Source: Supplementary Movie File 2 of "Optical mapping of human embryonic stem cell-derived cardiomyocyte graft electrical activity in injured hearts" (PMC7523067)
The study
The authors transplant human embryonic stem cell-derived cardiomyocytes expressing the calcium sensor GCaMP3 into cryoinjured guinea pig hearts, then image the hearts ex vivo with a water-soluble voltage dye, di-2-ANEPEQ, to study the electrical behaviour of graft and host.

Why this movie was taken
It follows electrical activation across the outer (epicardial) surface of one cryoinjured heart with a GCaMP3+ graft from the H7 line, 14 days after transplantation. The heart beats spontaneously, without external pacing; blebbistatin was used to stop motion. Only the di-2-ANEPEQ signal is shown; the dye reports voltage in both host and graft. Pseudocolour: black is rest, white is depolarised. Apex right, base left; the graft lies near the centre of the heart. Below is the host ECG, time-synchronised; the red vertical bar appears to mark the current time. Playback is one-twentieth of actual speed. The camera field of view was 2.3 × 2.3 cm; no clock or scale bar is printed.

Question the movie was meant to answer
On each beat, where does electrical activation start, and how does it spread over the heart?

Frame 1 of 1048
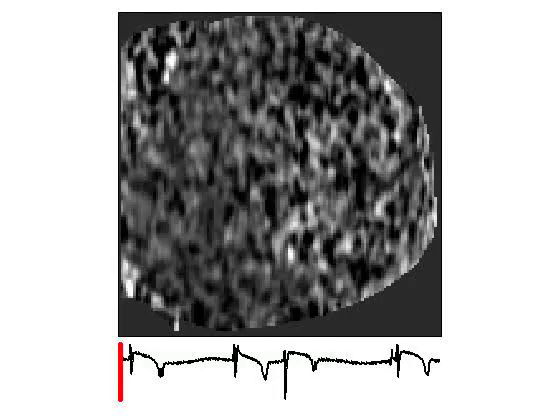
The ventricular muscle of this guinea pig heart is at rest, just before its first recorded beat. The time bar sits ahead of the first QRS complex, and di-2-ANEPEQ shows only scattered speckle with no coherent depolarised region or front. The isolated bright flecks are therefore probably noise in a small optical signal rather than cells firing.

In a normal heart, host cardiomyocytes hold a negative resting potential until the sinus impulse arrives through the AV node and Purkinje network. Sodium channels then depolarise each cell, gap junctions pass current to its neighbours, and calcium current sustains the plateau before potassium currents repolarise it. Blebbistatin blocks myosin, so this electrical cycle runs with little contraction.

Cryoinjury kills muscle and leaves scar that can block or slow conduction. The human graft cardiomyocytes near the centre are 14 days in place; such immature cells can often fire on their own, so they could follow the host, stay isolated, or drive it. The dye reports both populations and cannot by itself tell them apart.

The ECG ahead shows four ventricular complexes at uneven intervals. The third follows closely on the second's T wave and has a deeper downward deflection, suggesting a premature beat with a different activation path. Where it starts is the thing to watch.

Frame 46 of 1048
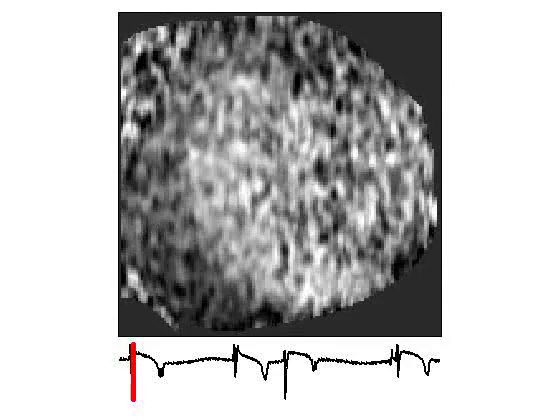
A compact area of muscle between the centre and the apex, probably including the graft, depolarises slowly on its own, and only then does the ventricle fire its first beat. Within a few frames of the start, di-2-ANEPEQ signal rises in this patch and holds at roughly a quarter of its later plateau for about 20 frames before the QRS begins near frame 32, while the base stays at rest. From about frame 38 a fast front leaves the basal side of the patch, crosses the middle of the base by about frame 42, and leaves the outer base and lateral margin still resting. That fast step is expected when sodium-channel upstrokes are handed from cell to cell through gap junctions.

A Purkinje-fed breakthrough would normally reach the surface during the QRS, not well before it, and no P wave precedes this beat on the recorded ECG. The slow lead therefore favours a graft trigger, with automatic or slowly firing graft cells bringing neighbouring host muscle to threshold. In infarcted pigs, graft-related tachycardias started in graft tissue in this way (PMC6524945). The graft's outline is not shown here, and injured host muscle could also depolarise slowly, so this remains probable rather than proven.

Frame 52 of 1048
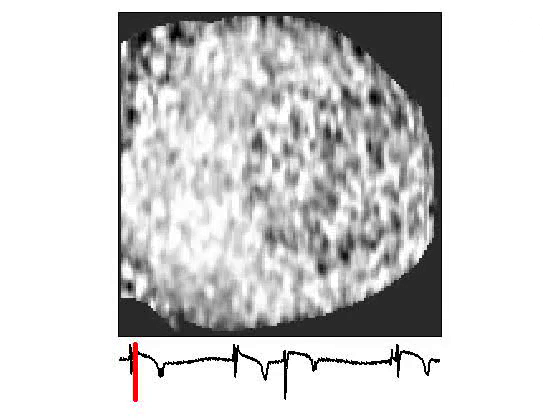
The ventricle completes most of its first activation: the wave crosses the basal muscle, and nearly the whole mapped epicardium is now depolarised. The outer base fires first, followed by one lateral margin, which is only about half depolarised when the time bar reaches the ST segment and is the last muscle to fire. The wave thus spreads sideways as well as toward the base, away from the patch that depolarised early. The front covers most of the base quickly, then the di-2-ANEPEQ signal there mainly brightens while one basal corner stays patchy. That later brightening probably reflects deeper cells within the dye's optical depth finishing their upstrokes.

In the ST segment, ventricular cells normally share a plateau held by calcium current against potassium current.

The central-to-apical muscle is more mottled than the base, and its upstroke is slow rather than a sharp step. A mixture of slowly firing graft and fast host cells would give this, as could scar or weak dye signal. Early repolarisation is not established, because no coherent recovery front appears and the T wave is still ahead.

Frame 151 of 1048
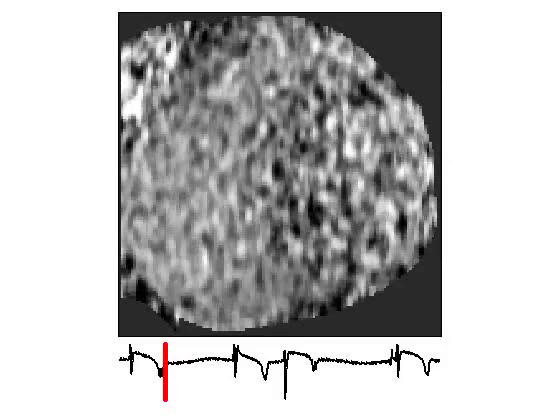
The ventricle holds its plateau and then repolarises. Early in the ST segment, the di-2-ANEPEQ signal strengthens and evens out as the mottled central-to-apical muscle fills in. This argues against early repolarisation or wholly silent scar there, and noise or slower-activating deeper cells remain possible. As the T wave develops the signal fades, dropping most as the wave ends. Inactivating calcium current and rising delayed-rectifier potassium current normally produce this slower recovery.

Base and central-apical muscle dim nearly together, with no clear recovery front. The base is now an even intermediate level, while dark gaps have opened near the centre and along the margin toward the apex. Some cells are therefore probably still finishing repolarisation, though the noise hides local order.

The basal corner I called patchy actually stayed mostly dark through the plateau, and bright patches now appear there as the ventricle recovers. It may be atrial tissue on its own timing, but noise is possible.

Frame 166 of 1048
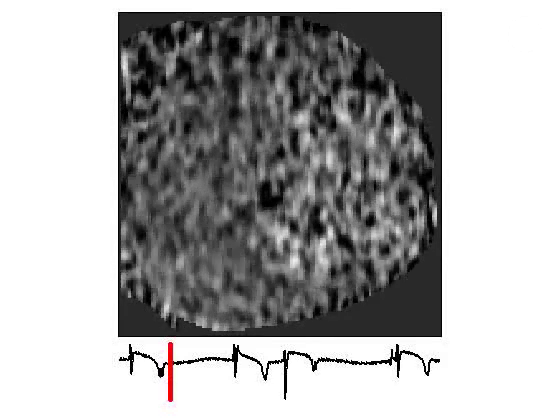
The ventricle is completing recovery from its first beat, with the base now dimming more clearly than the muscle toward the apex. As the time bar moves past the T wave, the di-2-ANEPEQ signal fades gradually across the base, slightly ahead on the side of the bright basal corner. The last steps of repolarisation normally depend on delayed-rectifier and then inward-rectifier potassium current. The apical half keeps bright speckle, so my "nearly together" no longer holds this late. Longer action potentials there, in host or graft cells, could explain it, but so could a noisier signal.

The basal corner loses its bright patches early in the interval and goes dark while the ventricle is still fading. A brief, separately timed signal supports atrial tissue. The thickened notch at the end of this T wave could be its ECG counterpart. If so, the impulse probably met a refractory AV node, since no QRS follows it and no new ventricular front appears.

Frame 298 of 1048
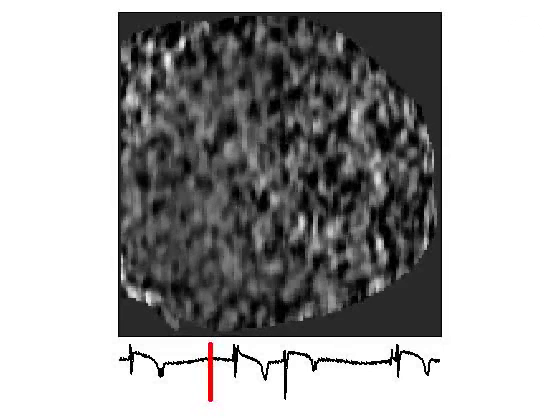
The ventricle settles into electrical diastole: the time bar travels along the nearly flat ECG with no QRS, and di-2-ANEPEQ shows no coherent front anywhere. Ventricular cells normally hold this resting potential with inward-rectifier potassium current while their sodium channels recover, so the muscle is probably excitable again and waiting for a trigger. No patch near the centre grows and spreads, so the graft does not launch a wave over the host in this pause, although a small isolated group of graft cells could fire unseen beneath the noise.

The last recovery is uneven. The base reaches rest first, while the central and apical muscle keeps a weak average signal for tens of frames into diastole before matching it. Noise alone should not lift the average, so longer action potentials or slow repolarisation in some graft or injured cells remain likely there.

The basal corner flickers, but never approaches its brief, strong brightening near the end of the T wave, so the atrial reading stands. The opposite basal corner brightens late along its edge. Atrial depolarisation could do this, but edge noise is likelier, because no distinct P wave accompanies it.

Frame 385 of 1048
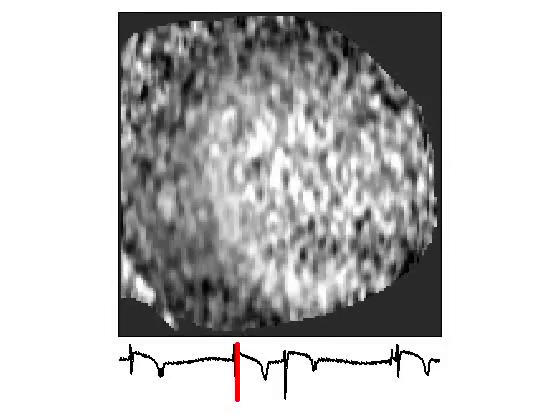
The same patch between the centre and the apex depolarises slowly again and leads the ventricle into its second beat. From about frame 340 to 345, di-2-ANEPEQ signal climbs there while the base rises only slightly, and by the start of the QRS near frame 371 the patch has reached about two-fifths of its plateau. Only around frame 381 does a fast front sweep out through the muscle on its basal side. The front now faces the still-resting outer base, and the lateral margins also lag.

The slow phase covers nearly the same area as before the first beat and begins about 25 to 30 frames before the QRS, which makes a chance patch of noise unlikely. Smoothing in time is not the cause, because the base fires in a steep step. No P wave comes before this QRS. A recurring local trigger, probably automatic or slowly firing graft cells that finally bring host muscle to threshold, now fits better than Purkinje-fed breakthrough. Slowly depolarising injured host cells remain possible.

The basal edge that I said brightened late actually dimmed and returned during diastole, and it is bright again during ventricular activation, so edge noise looks likelier than atrial depolarisation.

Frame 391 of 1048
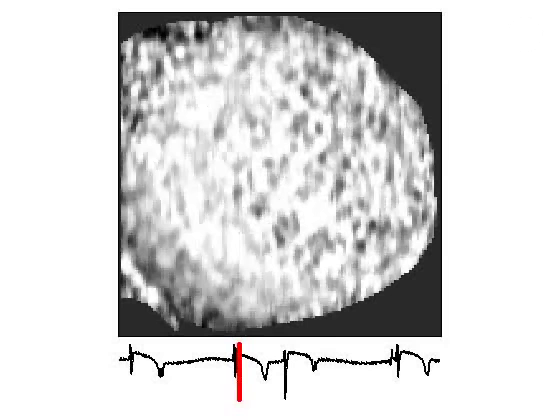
The ventricle completes most of its second activation, with depolarisation passing from the central muscle into the base as the QRS gives way to the ST segment. The front crosses the middle of the base quickly. Muscle along one lateral margin of the base, beside the persistently bright edge, fires last and still shows only partial di-2-ANEPEQ signal. That gradient probably means its upstroke is still under way, blurred by signal from several cell layers.

The apical rim fired later than the patch, so excitation spread both ways from between centre and apex, as expected from a local source there, though apical noise limits the detail. No fixed dark island remains near the centre, and the small dark spots there shift, so the mapped surface shows no large region of block around the graft. The patch's slow lead over the host still favours a graft trigger.

A second sharp spike rides on the end of this QRS, near frame 387. It could be a P wave, which would mean the atria fire after the ventricle has already started and cannot have triggered this beat.

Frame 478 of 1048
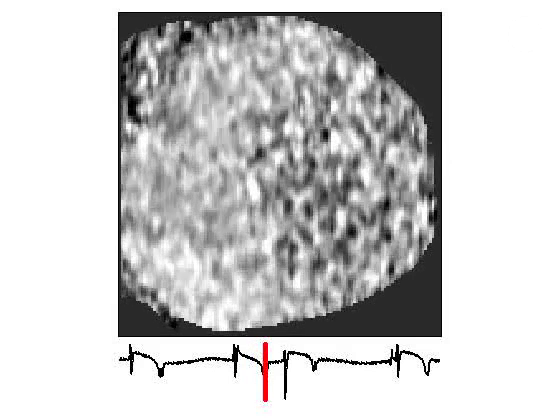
The ventricle shares a full plateau and then begins to repolarise, while the probable atrial corner fires early in the ST segment. About 14 frames after the extra spike on the QRS, the corner opposite the bright edge jumps to a strong di-2-ANEPEQ signal, near frame 401, well after the neighbouring base. That delay fits atrial muscle on its own timing, so this corner is not silent, although it stays bright longer than at the first T wave.

The late lateral margin fills in early in the ST segment, so the shadow there was a delayed upstroke rather than block. Around frame 437 the signal then steps down almost together over the whole heart, including both basal corners. So synchronous a step is probably partly a shift in recording level, not a recovery wave. Real repolarisation follows as the T wave deepens, when delayed-rectifier potassium current normally overtakes calcium current. At the T-wave trough the central-apical muscle is dimmer than the base, and the late-firing margin is brightest. Late recovery of late-firing cells would explain this margin if action potentials are similar in length.

The central-apical muscle, near the graft, may therefore regain excitability first. No new front has appeared yet.

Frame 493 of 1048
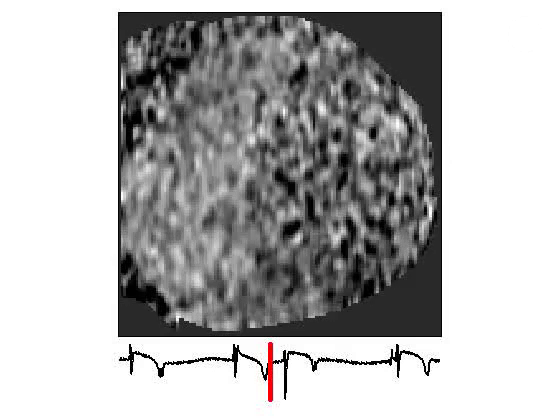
The ventricle is in the last phase of repolarisation after its second beat, and its cells are returning toward rest without a new trigger on the mapped surface. As the time bar leaves the T wave, di-2-ANEPEQ fades steadily everywhere. The late-firing basal margin loses its extra brightness, so it has nearly caught up with the rest of the base, as expected if it recovered late because it fired late. Inward-rectifier potassium current probably now completes this return.

The base still holds an even, intermediate signal, while the central-apical muscle is darker but heavily speckled. The patch between centre and apex passes half-recovery about 6 frames before the base, much as it did after the first beat, although after that beat its last return to rest was the slower one. A mixture of early-recovering host and slower graft or injured cells could give both.

Recovery may therefore be incomplete as the early third complex nears; a premature impulse would then meet some sodium channels not yet fully available. The dark spots near the graft shift about, and no patch there grows, so no early focus is visible yet.

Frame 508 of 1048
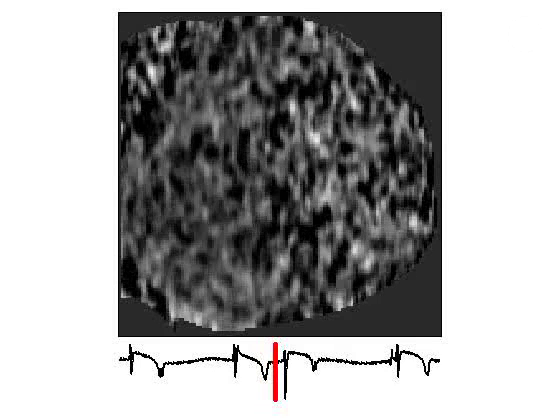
The ventricle is finishing repolarisation after its second beat, and much of the base is returning to rest before the premature complex arrives. As the time bar enters the short flat stretch between the T wave and the third QRS, di-2-ANEPEQ fades steadily through the base from an even intermediate level to mostly dark. Sodium channels there are probably becoming available again, so the early impulse may meet more excitable muscle than I suggested, although some cells could still be partly refractory.

The late-firing basal margin keeps a modest glow as its neighbours darken, so "nearly caught up" was premature, although the persistent edge signal makes this uncertain.

Between the centre and apex, scattered bright flecks stand out more as the base fades, but they shift and do not merge into a growing patch. An early focus near the graft remains possible but is not distinguishable from apical noise, and no front has launched.

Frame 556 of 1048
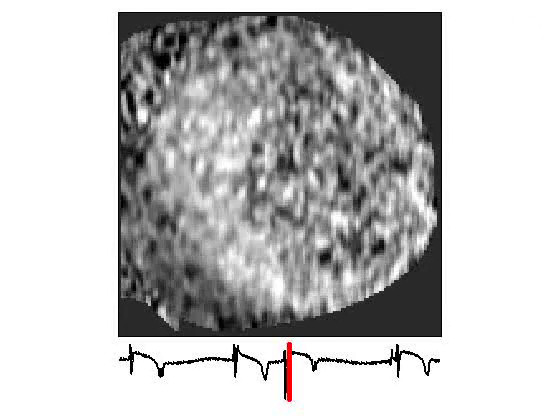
The ventricle fires its premature beat by a different entry to the mapped surface, and this time the central patch does not lead. The patch stays at rest up to the QRS, which begins near frame 538, with none of the slow local depolarisation that preceded the first two beats. Di-2-ANEPEQ signal first rises along the apical rim and in the muscle beside the patch, toward the apex and one lateral wall, around frames 549 to 551. It then sweeps quickly across the middle of the base. The patch itself lights up slightly later and stays darker than the muscle around it, while the late-firing lateral margin and outer base still rest.

This path fits the altered QRS, as the first note suspected. It suggests that host muscle fires first and that any graft cells in the patch are passed over or follow slowly. The trigger is not visible: it could be an early Purkinje or ventricular focus deep or near the apex, or an atrial impulse conducted very late. A graft trigger outside this patch or deep in the wall is not excluded.

The fast spread implies that most host sodium channels had recovered.

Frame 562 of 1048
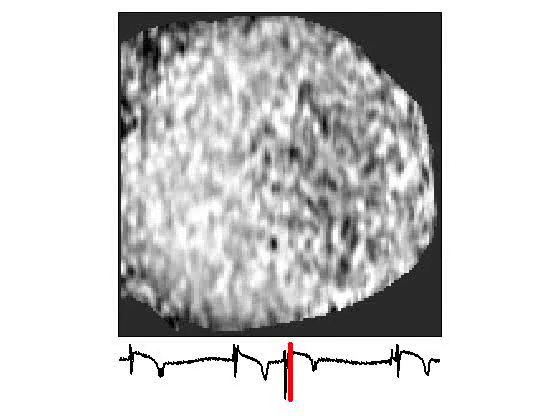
The ventricle completes activation of its premature beat, with depolarisation passing from the middle of the base to its outer edge and late-firing lateral margin. Di-2-ANEPEQ signal there fills in steps: the basal edge brightens first, then the shaded lateral margin, as the time bar moves into the early ST segment. The same margin lagged in the first two beats, so even an impulse that enters by a different path recruits this muscle late and without visible block. Its sodium channels had therefore probably recovered enough to conduct, despite its late repolarisation. The opposite basal corner stays mostly dark.

The muscle between centre and apex remains dimmer and more mottled than the base, and its rise is slower. Deeper cells finishing their upstrokes, graft cells that are weakly coupled or only partly recovered, scar, or low dye signal could explain this; the dark spots shift at first, so no fixed block is established. The basal half of the route is shared with the earlier beats, but the start is not, and the surface does not reveal what triggered the beat.

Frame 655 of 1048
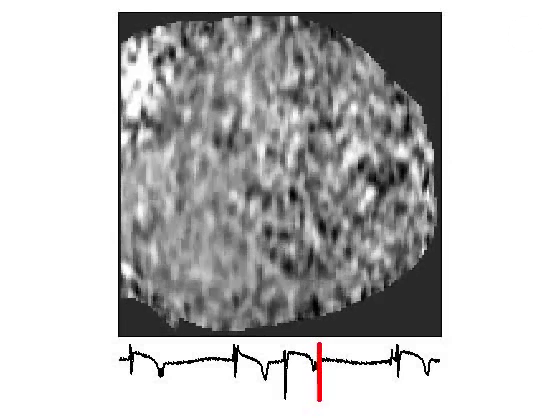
The ventricle holds its plateau after the premature beat and then repolarises, while a basal corner depolarises separately. The central-to-apical muscle fills in early in the ST segment, arguing against silent scar or fixed block there. Di-2-ANEPEQ then fades through the T wave toward an intermediate level. Near the centre the patch that fired late in this beat is not ahead of the base this time, so recovery again roughly follows activation order, as potassium currents normally overtake calcium current.

The corner that stayed mostly dark throughout the plateau turns compactly and strongly bright near frame 655, about 16 frames after the notch in the T wave. It fired in the same way near frames 149 and 401, each time shortly after a sharp ECG deflection, so this is probably atrial muscle with its P wave buried in the T wave. The firings are about 253 frames apart although the ventricular beats are not, which fits an atrial clock of its own better than a retrograde impulse. The neighbouring ventricle keeps fading, so no wave passes into it yet. No graft focus is visible.

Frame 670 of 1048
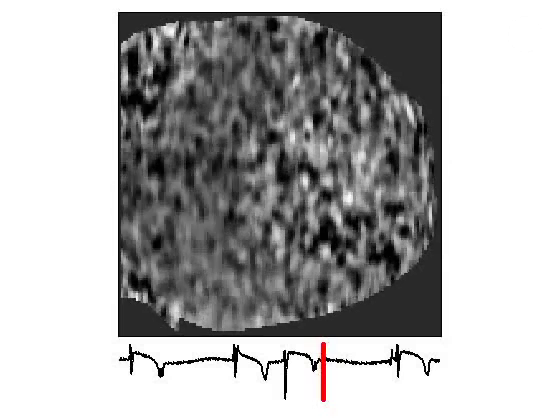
The probable atrial muscle at the basal corner finishes its action potential while the ventricle is still completing repolarisation. Its di-2-ANEPEQ signal stays strong at first, then breaks up and goes dark within about ten frames, whereas the neighbouring ventricular base fades gradually. A compact signal much briefer than the ventricular plateau fits atrial cells, whose action potentials are typically shorter, and this strengthens the atrial reading.

No front passes from the corner into the ventricle, and the ECG shows no QRS for a long stretch ahead. An atrial impulse this early probably met a refractory AV node, or the AV node is not conducting in this heart. The even spacing of the corner's firings makes a retrograde impulse from the premature beat less likely.

The late-firing basal lateral margin keeps a modest glow as the rest of the base darkens, so recovery again roughly follows activation. Around the graft, the shifting speckle forms no growing focus.

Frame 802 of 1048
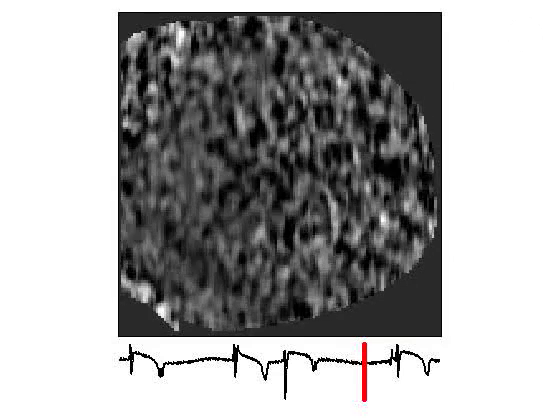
The ventricle finishes repolarising and settles back into electrical diastole after the premature beat. The base comes to rest first. Its late-firing lateral margin and the muscle between centre and apex keep a fading di-2-ANEPEQ signal for 20 to 30 frames longer, as some of this muscle did after the first beat. Graft or injured cells with slower repolarisation would explain the central and apical part. All then stay dark while the time bar crosses a flat ECG, so inward-rectifier potassium current is probably holding the cells at rest with their sodium channels available again.

This gives the graft a long window in which to capture excitable host muscle, but it launches no detectable wave, and the slow local depolarisation seen before the first two beats does not appear. A small uncoupled focus could still be hidden.

The probable atrial corner flickers, at times in a small patch, without an ECG deflection, but never as strongly or compactly as when it fired. The opposite basal edge brightens again, as in the first pause, which fits edge noise.

A small sharp deflection lies ahead, just before the fourth QRS. It could be a P wave, so activity before that beat should help identify its trigger.

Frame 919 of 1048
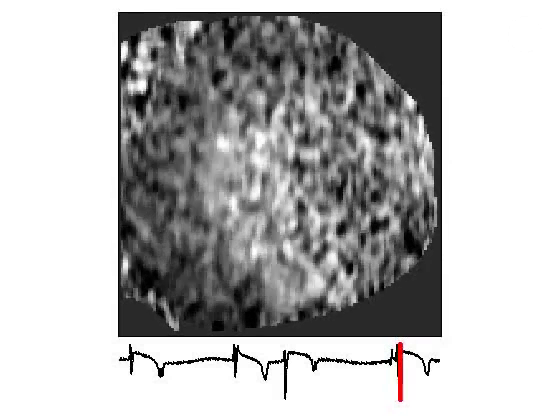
The ventricle fires its fourth beat from between the centre and the apex, and the atria fire almost at the same time. Through late diastole the ventricle stays at rest. The time bar passes a small sharp ECG deflection near frame 890, probably a P wave, and the probable atrial corner turns compactly bright about 17 frames later, as the QRS begins. Di-2-ANEPEQ signal then gathers in the central patch and spreads from about frame 916.

The atrial deflection precedes this QRS, so conduction through the AV node is possible, but the gap is short against the QT interval. The corner has also fired at even steps of about 253 frames throughout, whatever the ventricle did, and its two earlier isolated firings were not followed by a prompt beat. The closeness here may therefore be coincidence.

The patch leads its surroundings by only a frame or two, with no clear slow depolarisation like that before the first two beats. A graft trigger with a shorter lead or a host breakthrough at the same place could both give this, and the QRS resembles those of the first two beats. The middle of the base is only part way up, and the outer base and late-firing lateral margin still rest.

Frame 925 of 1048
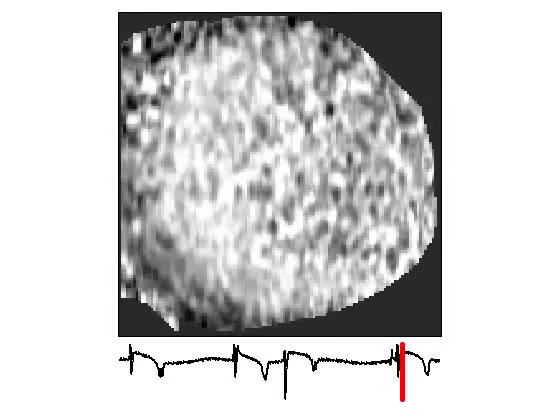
The ventricle completes most of its fourth activation. Depolarisation spreads from the central muscle through the middle of the base, then toward its outer edge, as the time bar enters the ST segment. The late-firing basal lateral margin is again last and still holds only partial di-2-ANEPEQ signal, so it is probably mid-upstroke, as in the earlier beats. It lagged in all four beats, including the premature one that began elsewhere, so the delay reflects a stable feature of this muscle, such as its distance from the entry points or slower coupling, rather than prematurity.

The muscle toward the apex brightens alongside the base, so spread both ways from near the centre is plausible, though apical noise hides any front.

The probable atrial corner has already lost its bright cluster and only flickers while the ventricle fires, as expected for a short atrial action potential. No separate graft focus is visible apart from the central start.

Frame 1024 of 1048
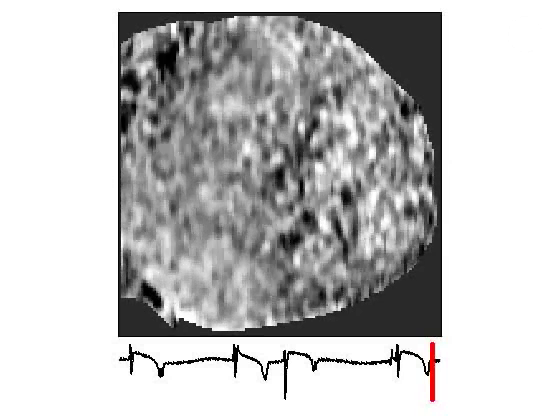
The ventricle completes its fourth plateau and repolarises in broadly the sequence seen after the second beat. Early in the ST segment, di-2-ANEPEQ signal fills the late-firing basal lateral margin, confirming that its shadow was delayed activation rather than block. The central muscle and middle of the base then dim first, while that margin stays strongly depolarised to the T-wave trough. Its signal drops as the T wave ends, probably as potassium currents outweigh the remaining calcium current, reaching half-recovery last. Late firing plus similar action-potential duration would explain this late recovery.

The probable atrial corner stays mostly dark through the plateau and T wave, without the compact firing seen just after the notched first and third T waves. This T wave is smooth, which fits an atrium that had already fired as this QRS began and was not yet due again.

Near the graft, dark gaps and flecks shift without a spreading focus. Three of the four surface activations began between centre and apex, two of them after a slow local depolarisation there; the premature one began nearer the apical rim.

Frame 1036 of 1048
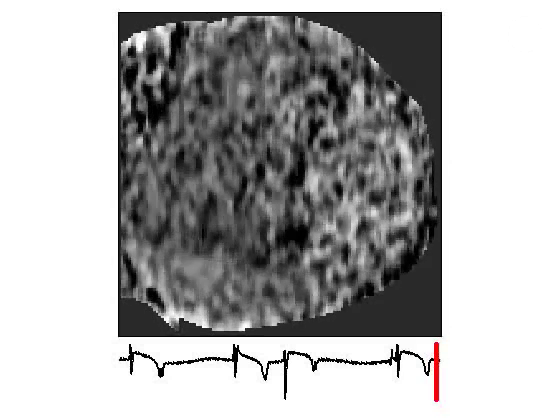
The ventricle is completing repolarisation after its fourth beat and is returning to rest as the recording runs out. While the time bar crosses the flat ECG after the T wave, di-2-ANEPEQ fades steadily through the middle of the base. The late-firing lateral margin fades too but keeps a clear glow next to its darker neighbours, as it did after the earlier beats. This fits cells that fire late and recover late, with inward-rectifier potassium current probably finishing the return, although the bright edge beside them may exaggerate the difference.

The apical half loses brightness overall but recovers more slowly than the base, as it did after the first and third beats, so some graft or injured cells there probably repolarise late; the speckle hides any order within it. A dark patch near the graft appears, breaks up and reappears, which is no evidence of fixed scar or block. The probable atrial corner flickers in patches without an ECG deflection, so I would not call it a new atrial beat.

No graft focus spreads into the recovering host.

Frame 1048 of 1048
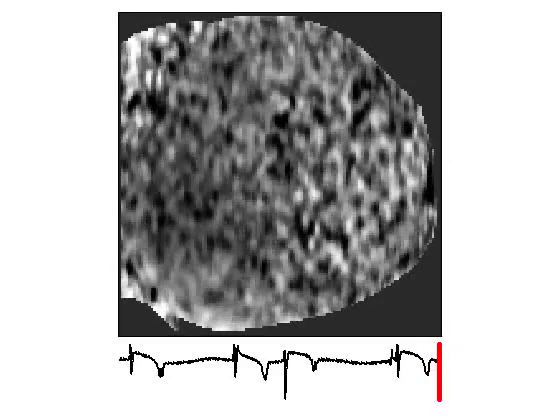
The ventricle ends the recording with the base close to rest and no new beat under way. The ECG stays flat as the time bar reaches its end. The middle of the base remains dark, while the late-firing lateral margin and the apical half keep a fading glow. This fits cells finishing repolarisation late, probably as inward-rectifier potassium current restores their resting potential. Around the graft, the dark gaps and flecks keep rearranging without a growing focus.

The probable atrial corner brightens in clumps along its edge in the last moments. Its steady cycle makes another firing due only after the recording stops, so this is probably noise.

Across the four beats, the base and its lateral margin always fire last, but the start differs. In the first two beats a patch near the centre depolarises slowly before the QRS and the host front leaves from it, which favours a graft trigger. The premature beat starts nearer the apical rim and reaches the patch late. The fourth starts in or beside the patch with little lead. Without the GCaMP3 signal, this movie cannot prove that the patch is graft.

